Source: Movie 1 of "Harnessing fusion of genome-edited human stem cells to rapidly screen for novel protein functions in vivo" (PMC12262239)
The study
The authors use polyethylene glycol to fuse human cells that each carry different fluorescent tags at endogenous genes, as a quicker alternative to successive rounds of genome editing, and use clathrin-mediated endocytosis to test how fused cells behave.

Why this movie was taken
It compares live SK-MEL-2 human melanoma cells of two kinds. Top row: control, edited successively to carry both tags. Bottom row: a clone expanded from a fusion of two single-tagged lines. Columns: Dnm2-GFP (dynamin2, a GTPase involved in vesicle scission; grey, green in merge), Clta-RFP (clathrin, the vesicle coat protein; grey, magenta in merge), and merge. Insets enlarge the dashed boxes. Imaging is TIRF, which shows the basal cell surface. The printed clock runs 00:00 to 05:00, taken as min:s; the methods give one image per second for 5 min, though the results text mentions 4-minute movies. Playback 10 frames/s. Scale bar 5 µm.

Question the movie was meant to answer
How do the clathrin and dynamin2 signals behave over time in the fused clone compared with the genome-edited control?

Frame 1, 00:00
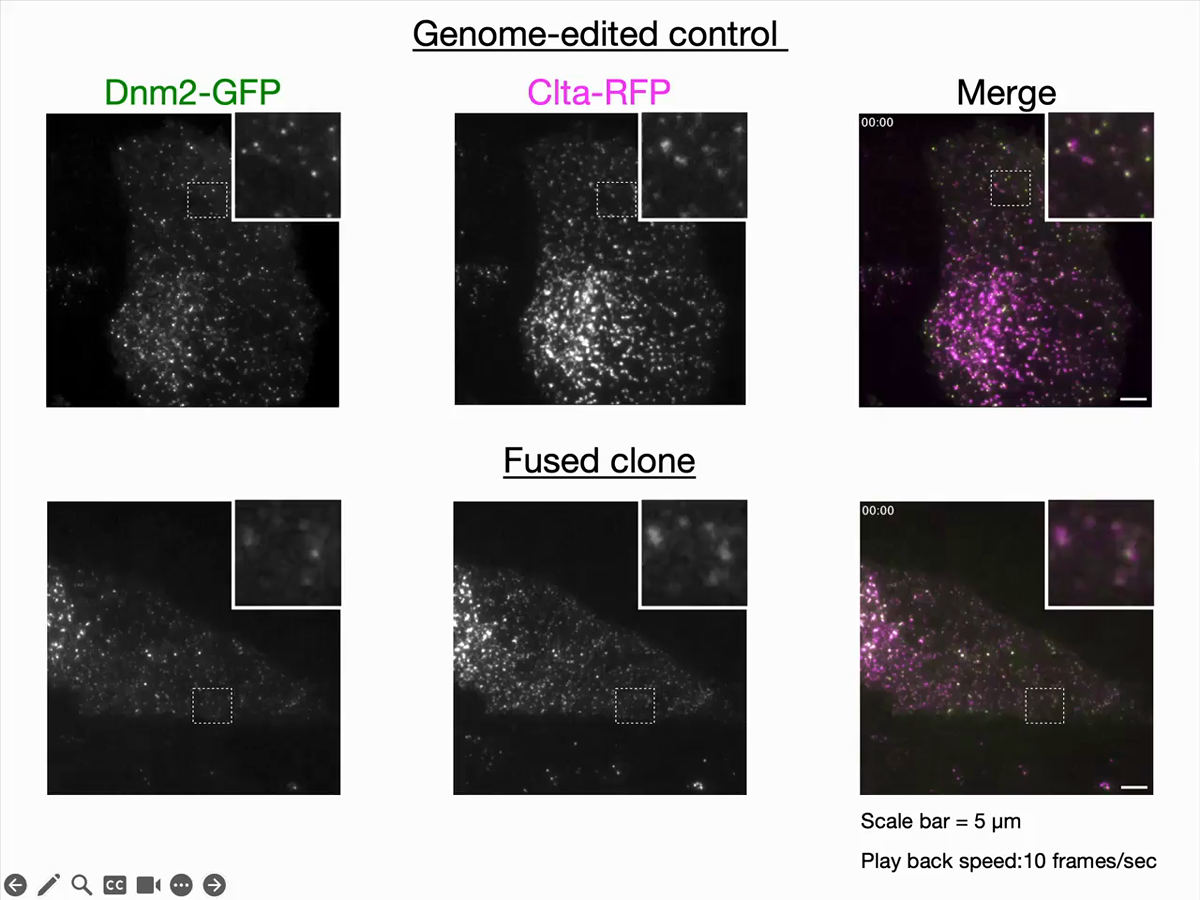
Both melanoma cells are taking up membrane by clathrin-mediated endocytosis. In work on many cell types, clathrin triskelia assemble with adaptors into a coat that bends the plasma membrane into a pit over tens of seconds. Dynamin2 arrives at low levels early, then peaks as it assembles around the neck and uses GTP hydrolysis to cut the vesicle free. In TIRF, a productive site should therefore show as a clathrin spot that brightens, gains a dynamin2 burst, and vanishes as the vesicle leaves and uncoats. The experiment asks whether tagged clathrin and dynamin2, brought together from two parent lines by fusion, keep that sequence.

At this moment the basal membrane of each cell carries many clathrin spots at once, and dynamin2 marks only some of them strongly, as expected if sites are at different, unsynchronised stages. Each cell also has a crowded region of large, bright clathrin structures, probably long-lived plaques or clustered pits, though clathrin on internal membranes near the surface could contribute. The fused clone clearly contains both proteins in discrete spots, so both tags are expressed and membrane-recruited; dynamin2 is dimmer in its enlarged region than in the control's. One frame cannot show order or lifetime.

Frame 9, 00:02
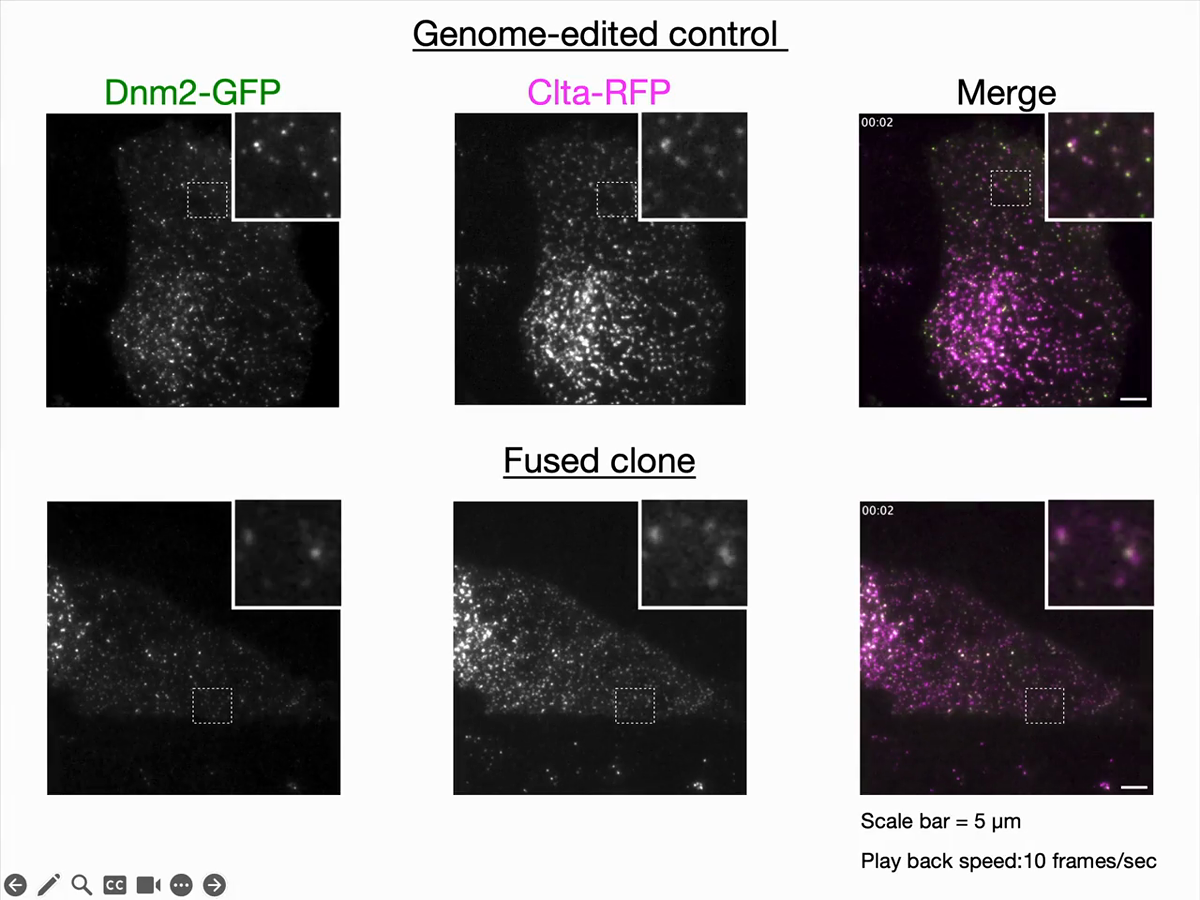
The control cell is adding dynamin2 to a clathrin cluster that was already in place, while the wider population of pits in both cells barely changes. In the control's enlarged region, the cluster carried a modest dynamin2 spot at the start, and that spot becomes about 70% brighter within two to three seconds while the clathrin stays level. That fits dynamin2 being recruited from the cytosol by adaptor proteins onto a formed coat. A slight vertical movement of the membrane in the TIRF field could mimic a rise, but should brighten clathrin in step.

In the fused clone's region, dynamin2 stands out more clearly at one clathrin-positive site, where it sits at the edge of the clathrin patch. That spot was already there at the start and gains only slightly, so most of the change is the falling haze around it. The haze drops even outside the cell, so it does not report protein loss.

Most spots and both crowded clathrin regions stay in place, as expected when pits take tens of seconds to mature. No site has yet been followed through to disappearance, so scission is not shown.

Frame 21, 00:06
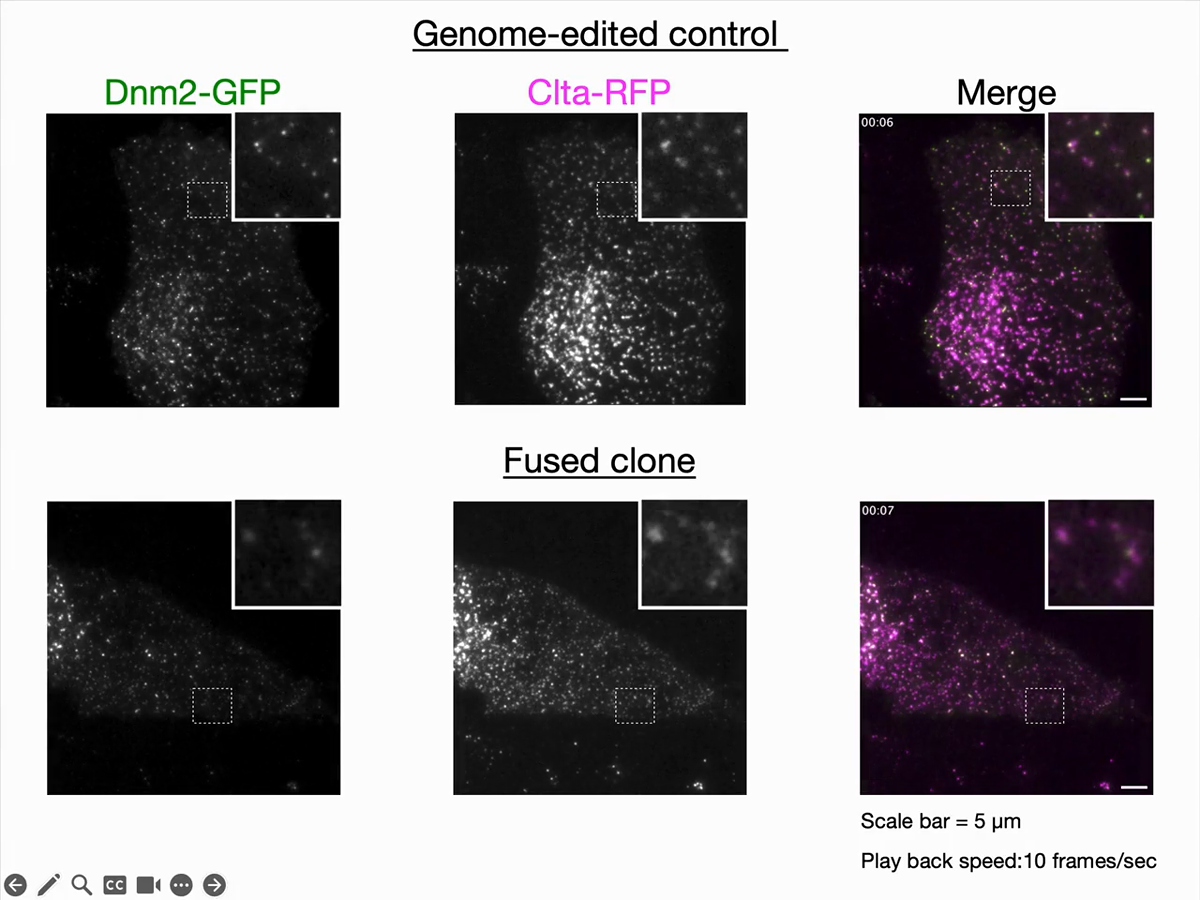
Dynamin2 is weakening at the sites where it had just gathered, while clathrin stays. In the control's enlarged region, the clathrin cluster that had gained a bright dynamin2 spot now carries a fainter one, and in the fused clone the strongest dynamin2 spot has also faded. Clathrin remains at both, with the clone's patch looking more spread out and its neighbouring site at least as bright as before.

If these were completed scissions of single pits, clathrin should soon vanish too, so dynamin2 probably came and went without the whole site leaving. Transient dynamin2 visits are known at immature pits, and one pit budding from a cluster could look the same. Dynamin2 spots dim fairly broadly in the control inset, so bleaching or focus may contribute.

Most clathrin sites, including both crowded regions, hold position over these four to five seconds, short beside a typical pit lifetime. Dynamin2 thus appears to turn over faster than the coat in both cells, but scission is still not shown.

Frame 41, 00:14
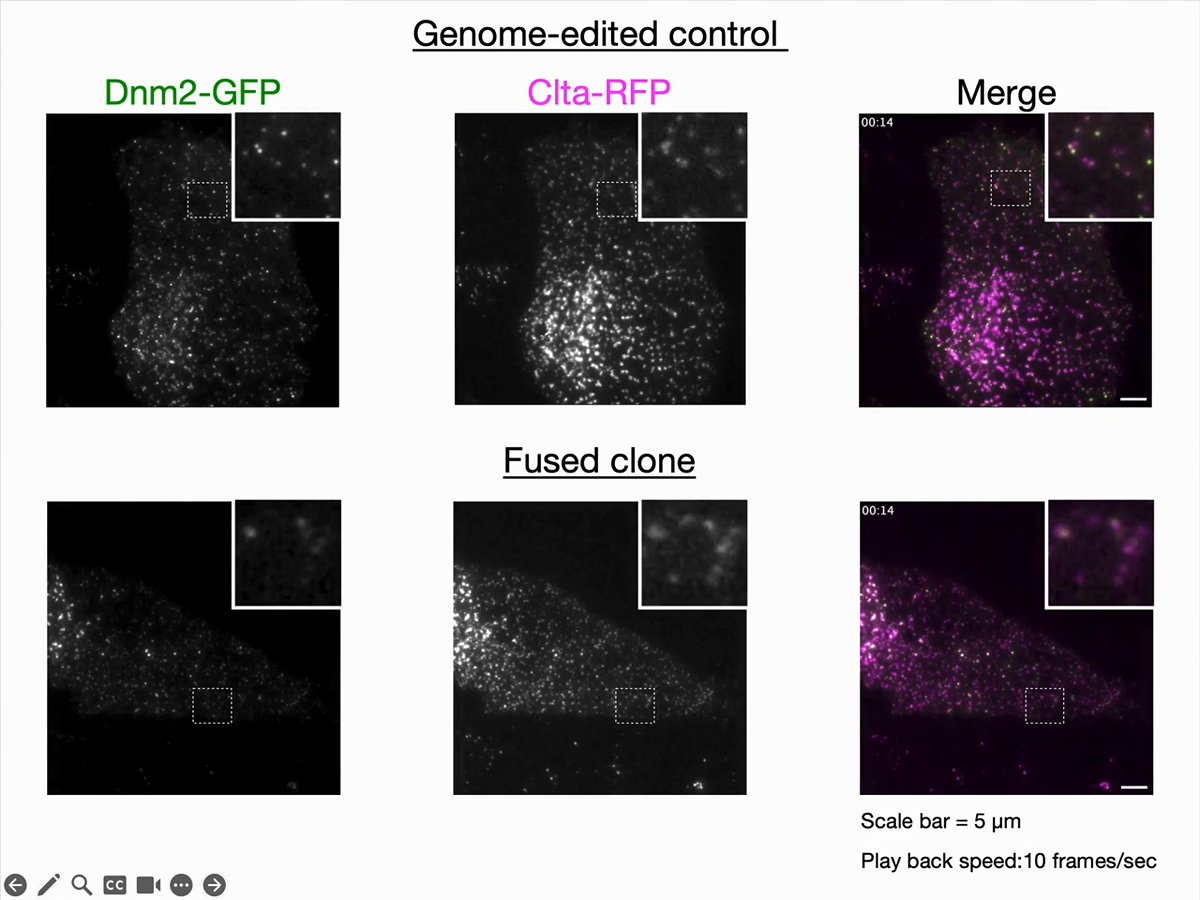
Dynamin2 is being redistributed among clathrin sites in both cells, with fresh recruitment at some while others lose it. In the fused clone's enlarged region, the site that held the strongest dynamin2 has lost most of it within a couple of seconds, yet its clathrin patch persists, now looking like several adjoining spots. As it fades, dynamin2 appears at about 00:07 on a different coat in the same group and stays there, and the isolated neighbouring site keeps its clathrin and regains dynamin2 only at the end of the interval. Neighbouring coats therefore load dynamin2 independently, probably reflecting differences in pit maturity.

In the control's region, several dynamin2 spots are brighter or newly visible, one of them just beside the site that had the brief gain, while the clathrin cluster looks dimmer and less compact. These opposite changes argue against focus as the sole cause. Both cells also dim steadily, as expected from bleaching, but bleaching cannot brighten one site while its neighbour fades. The weaker clathrin could mean that some pits budded from the cluster or that its coat is fluctuating; no isolated pit is cleanly followed to loss. Elsewhere, most clathrin remains anchored, including both crowded regions.

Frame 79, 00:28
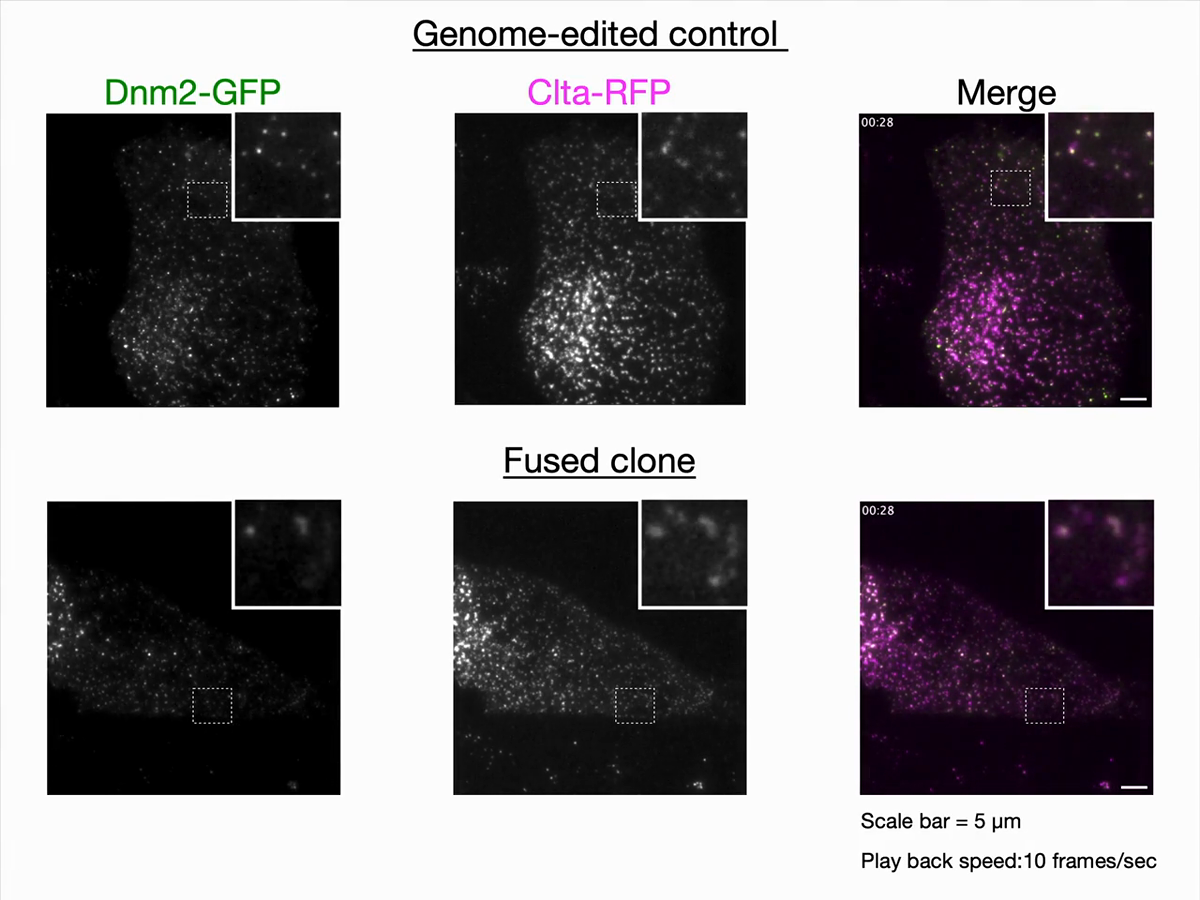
Over these 14 seconds, the fused clone's clustered coats are reorganising pit by pit. In its enlarged region, the chain of adjoining clathrin spots persists for several seconds, then loses its middle members, leaving a bright clathrin spot at one end and a separate one at the other. Dynamin2 has gathered on the first, and the isolated neighbouring site also keeps both proteins. The lost coats may have budded and uncoated, but no clear dynamin2 burst precedes their loss at this resolution. Abortive disassembly or lateral rearrangement therefore remains possible.

In the control's region, one bright dynamin2 spot persists and its clathrin becomes more distinct, while several nearby dynamin2 spots fade and new ones appear. That stable site shows that not all dynamin2 is as short-lived as the earlier visits suggested.

Both crowded regions hold their clathrin largely in place, supporting long-lived plaques or pit clusters. Both cells thus combine stable coats with local turnover, but their lifetimes cannot yet be compared.

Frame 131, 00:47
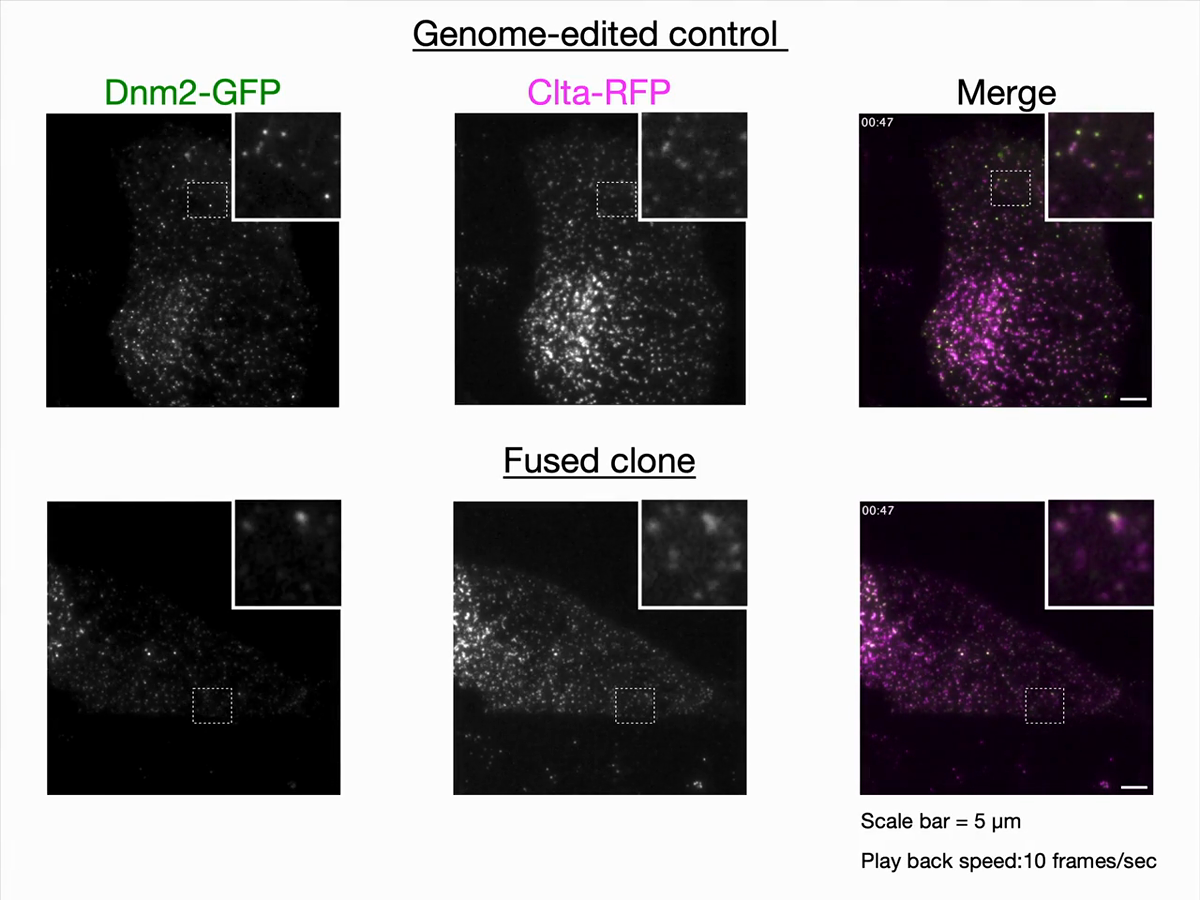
Dynamin2 in the fused clone is building on a coat that was already in place, the order expected of a maturing pit. At one coat of the clathrin patch left after the earlier reorganisation, dynamin2 is weak until about 00:31, climbs from 00:32, more than doubles by 00:42 and stays strong to 00:47 while clathrin persists. A ten-second climb looks more like neck assembly than the brief visits seen earlier; in other cells the burst before scission builds over about 20 to 30 seconds (PMC3323523). The patch holds at least two adjoining coats, and dynamin2 sits on only one of them, so neighbours within a fraction of a micron mature separately. The coat has not left, so scission remains unproven.

The isolated neighbour does the reverse, losing about half of its dynamin2. Its clathrin brightens to about 00:38 and then falls back, but is still there, so this was probably unproductive recruitment or one pit leaving an unresolved cluster.

In the control's region, the dynamin2 site I called stable has now dimmed, with a smaller fall in its clathrin, so it was longer-lived rather than permanent. Elsewhere there, a dynamin2 spot with little clathrin has grown from about 00:30 to become one of the brightest, perhaps a small or weakly labelled coat. Both crowded clathrin regions still largely persist.

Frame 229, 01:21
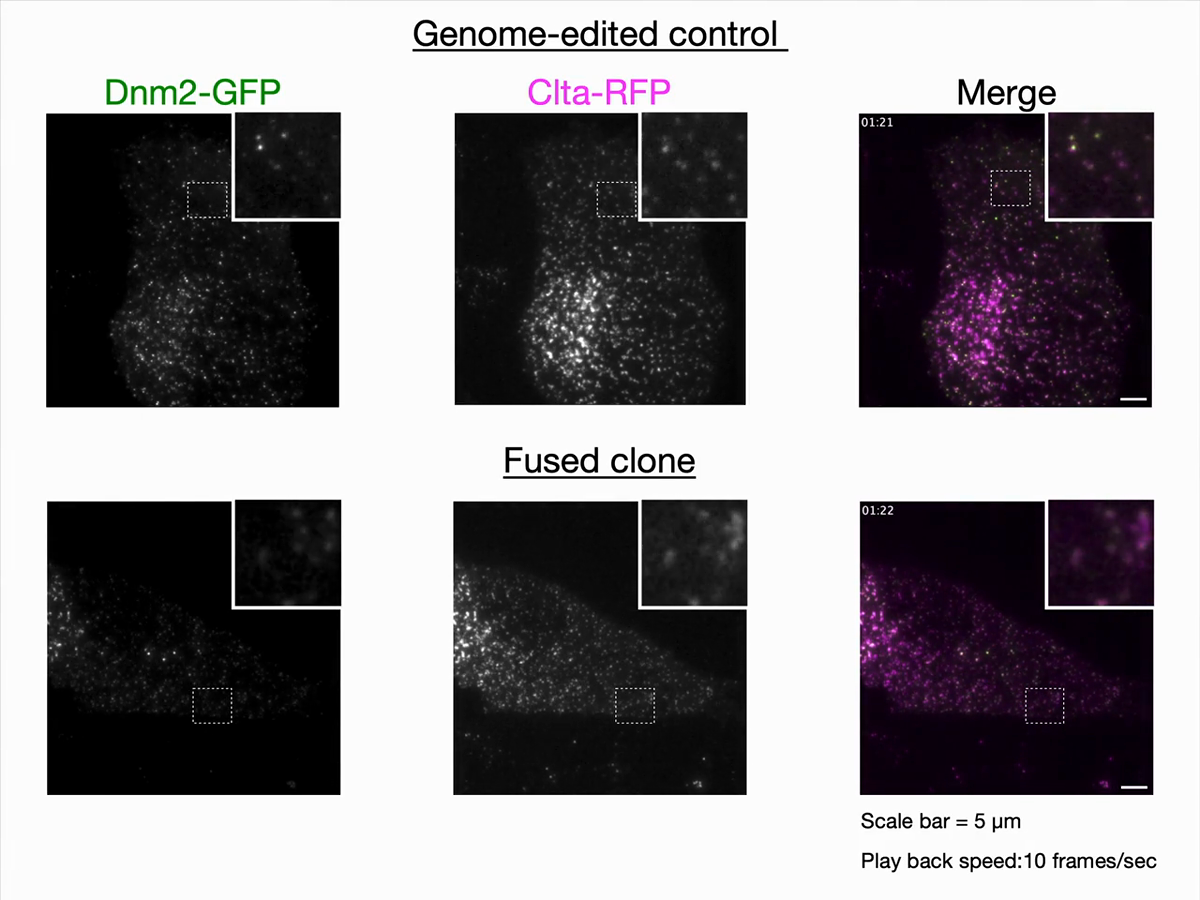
The fused clone loses one coat of its clathrin pair, but the pit where dynamin2 had been building stays. By about 00:57 the adjoining coat, which carried little dynamin2, has gone. The pit beside it keeps a compact spot of both proteins, its dynamin2 falling to less than half of its peak by 00:55, recovering partly at about 01:00 and then fading over 20 seconds; both signals are weak but present at 01:22. A dynamin2 burst here was therefore not followed by prompt loss of the coat, and the coat that did leave had no clear burst and may have aborted.

A clathrin spot without dynamin2 also glides across this region between about 01:06 and 01:16, passing over the pit at roughly 0.2 µm per second. Pits are anchored, so this is probably clathrin on an internal carrier near the surface, and it explains a passing rise in clathrin at the pit.

In the control's region, the spot that was bright in dynamin2 with little clathrin loses its dynamin2 between about 00:58 and 01:15 while clathrin appears at the same place. That is the reverse of the usual order and argues against a pit budding and leaving; a new coat forming there is possible. Two adjoining sites carry strong dynamin2 over the clathrin cluster. In the clone's interior, a few dynamin2-bright sites last the whole interval, probably stalled pits or sites of repeated recruitment. Both crowded clathrin regions persist.

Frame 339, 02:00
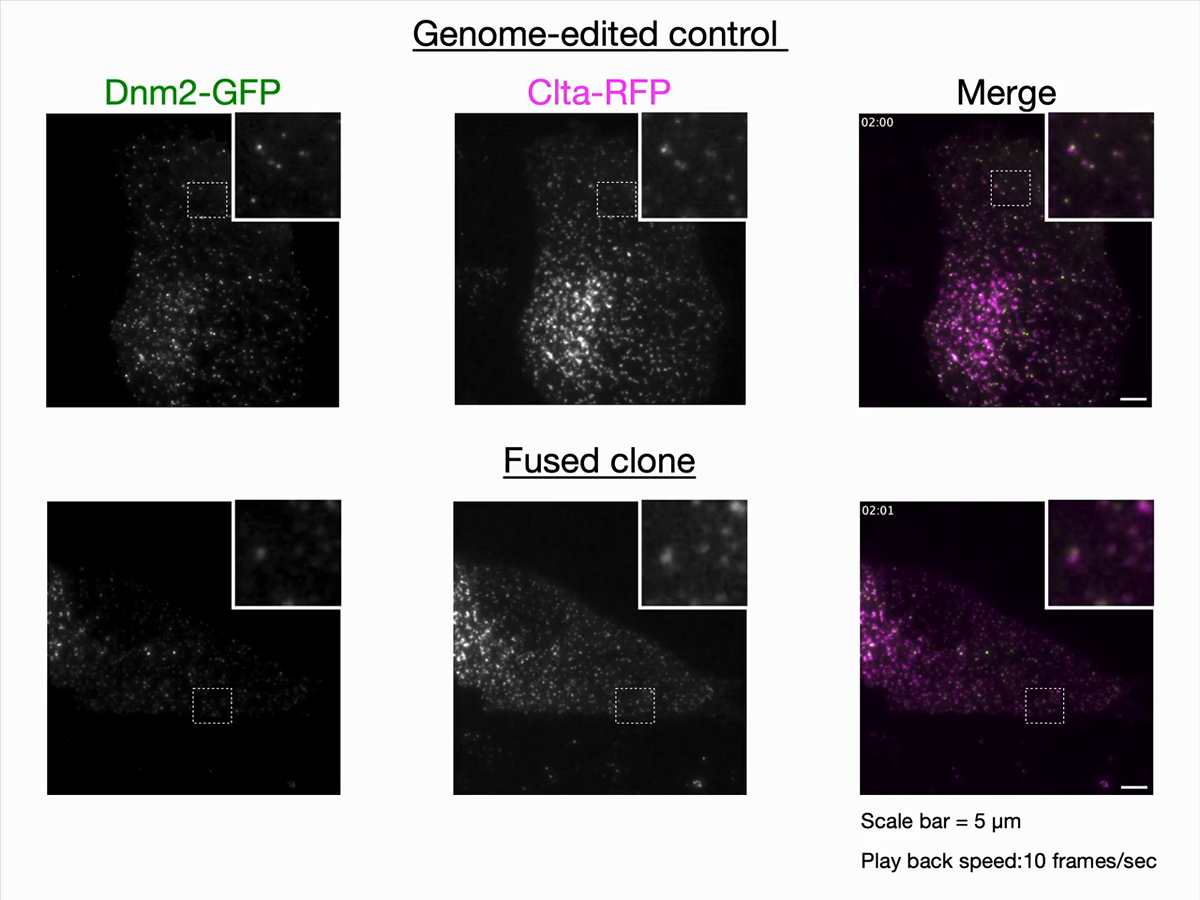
The fused clone is again loading dynamin2 onto a coat that formed first. In its enlarged region, one clathrin patch persists from 01:22 with little dynamin2 and waxes and wanes; its elongated outline resolves into two coats roughly 0.3 µm apart. By about 01:58 a distinct dynamin2 spot sits on one of the two and is still there at 02:01, while the other carries clathrin alone. This repeats the order seen at the pit that gained dynamin2 after 00:32, so the tagged proteins probably still couple neck assembly to coat maturation, although this pit has not yet left. The crowded coats beside it resolve into more separate spots, through budding, disassembly or rearrangement.

In the control's region, one of the two strong dynamin2 sites has lost that signal and most of its clathrin, consistent with vesicle release. The other position still carries both proteins, and dynamin2 now also marks neighbouring clathrin; a replacement pit there cannot be excluded.

In the clone's interior, two dynamin2-bright sites outlast the interval while the one between them dims, so even these long-lived sites turn over unequally. Both crowded clathrin regions persist.

